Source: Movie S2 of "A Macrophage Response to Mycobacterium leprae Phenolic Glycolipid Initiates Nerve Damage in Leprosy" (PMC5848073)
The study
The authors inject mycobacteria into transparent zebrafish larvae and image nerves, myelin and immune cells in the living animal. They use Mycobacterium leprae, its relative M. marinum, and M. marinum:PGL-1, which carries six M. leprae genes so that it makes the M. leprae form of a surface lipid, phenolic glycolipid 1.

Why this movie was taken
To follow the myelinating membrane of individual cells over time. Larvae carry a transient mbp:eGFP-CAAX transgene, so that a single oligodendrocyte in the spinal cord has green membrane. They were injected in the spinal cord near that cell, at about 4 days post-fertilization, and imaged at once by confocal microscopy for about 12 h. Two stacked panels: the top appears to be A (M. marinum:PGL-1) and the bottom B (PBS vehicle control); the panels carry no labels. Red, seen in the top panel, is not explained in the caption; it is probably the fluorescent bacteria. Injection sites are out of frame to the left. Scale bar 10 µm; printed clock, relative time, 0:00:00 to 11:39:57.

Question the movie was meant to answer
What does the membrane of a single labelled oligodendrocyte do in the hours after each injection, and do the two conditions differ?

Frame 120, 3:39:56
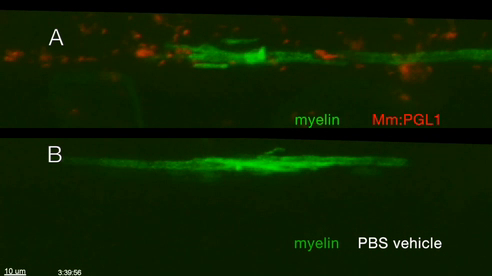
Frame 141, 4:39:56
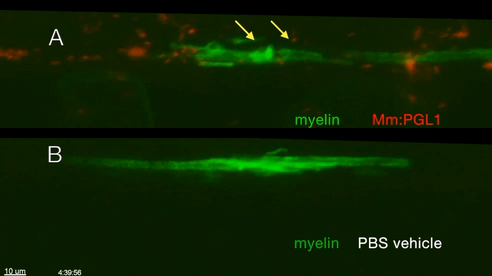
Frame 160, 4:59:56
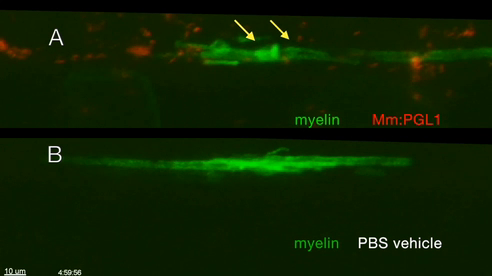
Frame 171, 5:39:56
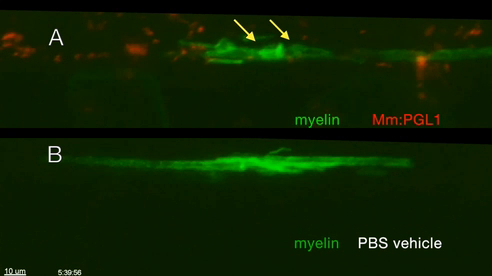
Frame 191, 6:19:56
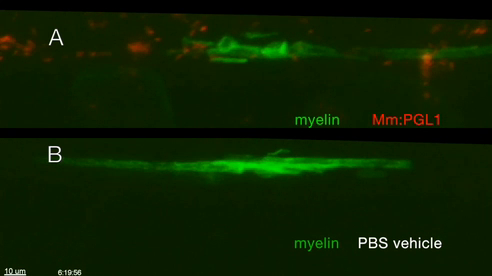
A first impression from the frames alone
One membrane ring widens for about five hours with no large bacterial cluster over it. Seen: a mound (3:39:56) becomes an arch, then a loop with a dark centre (4:39:56), then a ring of about 7 µm at 6 h and 9-10 µm by 8-10 h. Bacteria near it are small deposits that mostly drift with the tissue, and the control forms no ring. Membrane reshaping is what the movie was made to look for. The less expected parts are slow growth, a lumen that never collapses, and a size close to that of a cell. Inference: fluid between wraps, membrane lifted off the axon, or membrane stretched around an unlabelled phagocyte or neuronal cell body. A ring around a cell predicts that the lumen stops growing at the size of that cell.

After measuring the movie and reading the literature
Slow myelin ring is the paper's own protrusion
In one zebrafish larva injected with bacteria carrying a leprosy lipid, a small bump on one cell's myelin slowly swells into a ring about 11 micrometres across, and this appears to be one of the three myelin protrusions the authors describe and mark with arrows.

The observation is real, for one ring in one cell. What fills the ring cannot be tested in this movie, and the one extra lead I had, an early bacterial contact, failed its base-rate check.

The movie holds 36 time points, 20 min apart. On the upper margin of the oligodendrocyte in the Mm:PGL1 animal, a flat sheath becomes a mound at 200-240 min, a loop by 260-280 min and a clear ring by about 360 min. Outer width rises from about 7.2 to 11 µm by 520-580 min and is about 10-11 µm to 660 min; rim-to-rim distance rises from about 4 to 8 µm, then reads lower (5-6 µm) as the rim fades, so the plateau is less certain than the growth. The lumen keeps 0.63-0.86 of rim signal. The panel dims strongly, including a neighbouring sheath, so late fading is not evidence of membrane loss. The single PBS cell shows no ring by eye.

From 220 to 660 min no red lies within 5 µm of the ring centre, with small deposits mostly 7-13 µm away. Outside the stated window, clusters overlie the site at 80-100 min and cross it at 660-700 min. But 14 of 38 positions along the cell had as much early red, and the second bulge formed where little was seen. Contact as trigger is unsupported here.

Biologically this is the paper's own result. The Movie S2 legend says the sheath bulges from about 5 h and three protrusions begin to form, with arrows; by my tracking the first arrow points at this ring's future site. The text says protrusions bulge and expand, and Figure 3G shows it in stills. Open rings appear in Figures 2-4 and Movie S1. Of four other movies opened, one shows finished rings and none shows one forming; three are whole-tract movies where a small ring could be missed.

Lifted or decompacted membrane is the best guess for the content, from the paper's EM and filmed myelinosomes and myelin swelling elsewhere (PMC5116090, PMC7618902), although the decompacted profiles in that EM are much smaller than the ring. A neuronal cell body inside remains possible: the ring stops near cell size, and such wrapping is known, but the authors found no nuclei in protrusions (Figure 3F). PGL-1 as cause rests on the paper's counts, not on this cell.

What is left as new is a diameter curve for one ring, so interest is low.

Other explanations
Content of the ring, alternatives to lifted membrane:
1. A neuronal cell body (about 20%). For: width levels off near 11 µm, close to cell size; neuronal cell bodies sit beside the tract in Figure 4 EM; zebrafish oligodendrocytes wrap cell bodies, 5 of 43 wild-type cells. Against: that wrapping is reported during sheath formation; in Figure 3F protrusions did not coincide with labelled nuclei, though that is another animal at 4 days.
2. An unlabelled phagocyte (about 10%). For: macrophages are unlabelled; paper finds macrophages in lesions of 10 of 11 animals fully. Against: content fixed in place for about 7 h without red; no nuclei in Figure 3F.
3. Optical overlap of two sheaths (about 5%). Against: continuous mound-arch-ring sequence.
Cause, separate question: general degeneration of a cell hurt by injection or light (about 25% as main or contributing cause). For: near the injection, several parts of the cell round up. Against: the one PBS cell is stable. Not testable with one cell each.
Dimming or focus drift: real late, does not explain growth before 480 min.

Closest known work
Nearest: PMC5848073 (source; passages and figures opened): same event in the same movie. Left over: only a diameter curve for one ring.
PMC5116090 (opened, passages): myelinosomes in mouse neuroinflammation, filmed forming at discrete internode spots and lifting off the axon (n = 13), 83.7% close to blood-derived macrophages. Same kind of local out-folding; cause and animal differ.
PMC7618902 (opened, passages): myelin swelling as early damage in zebrafish and rodents, sometimes resolving, without matching axonal change. Trigger differs.
PMC5912901 (opened, passages): wrapping of neuronal cell bodies in zebrafish; similar rings, formed during sheath formation.
PMC7337504 (not opened, search extract only): periaxonal swelling in NKCC1b mutants.

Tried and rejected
Early-contact idea: weakened by the base rate, 14 of 38 sites, and by the second bulge.
Automatic circle fit: locked onto noise early and under-sized the ring. Ray-based fit: over-sized it at 480-600 min (up to 14.0 µm). Dark-lumen detector: picked gaps between debris in A and missed the visible ring, so its low values in B are not evidence; absence in B rests on inspection. The retained widths depend on hand-placed centres, with no repeat observer.

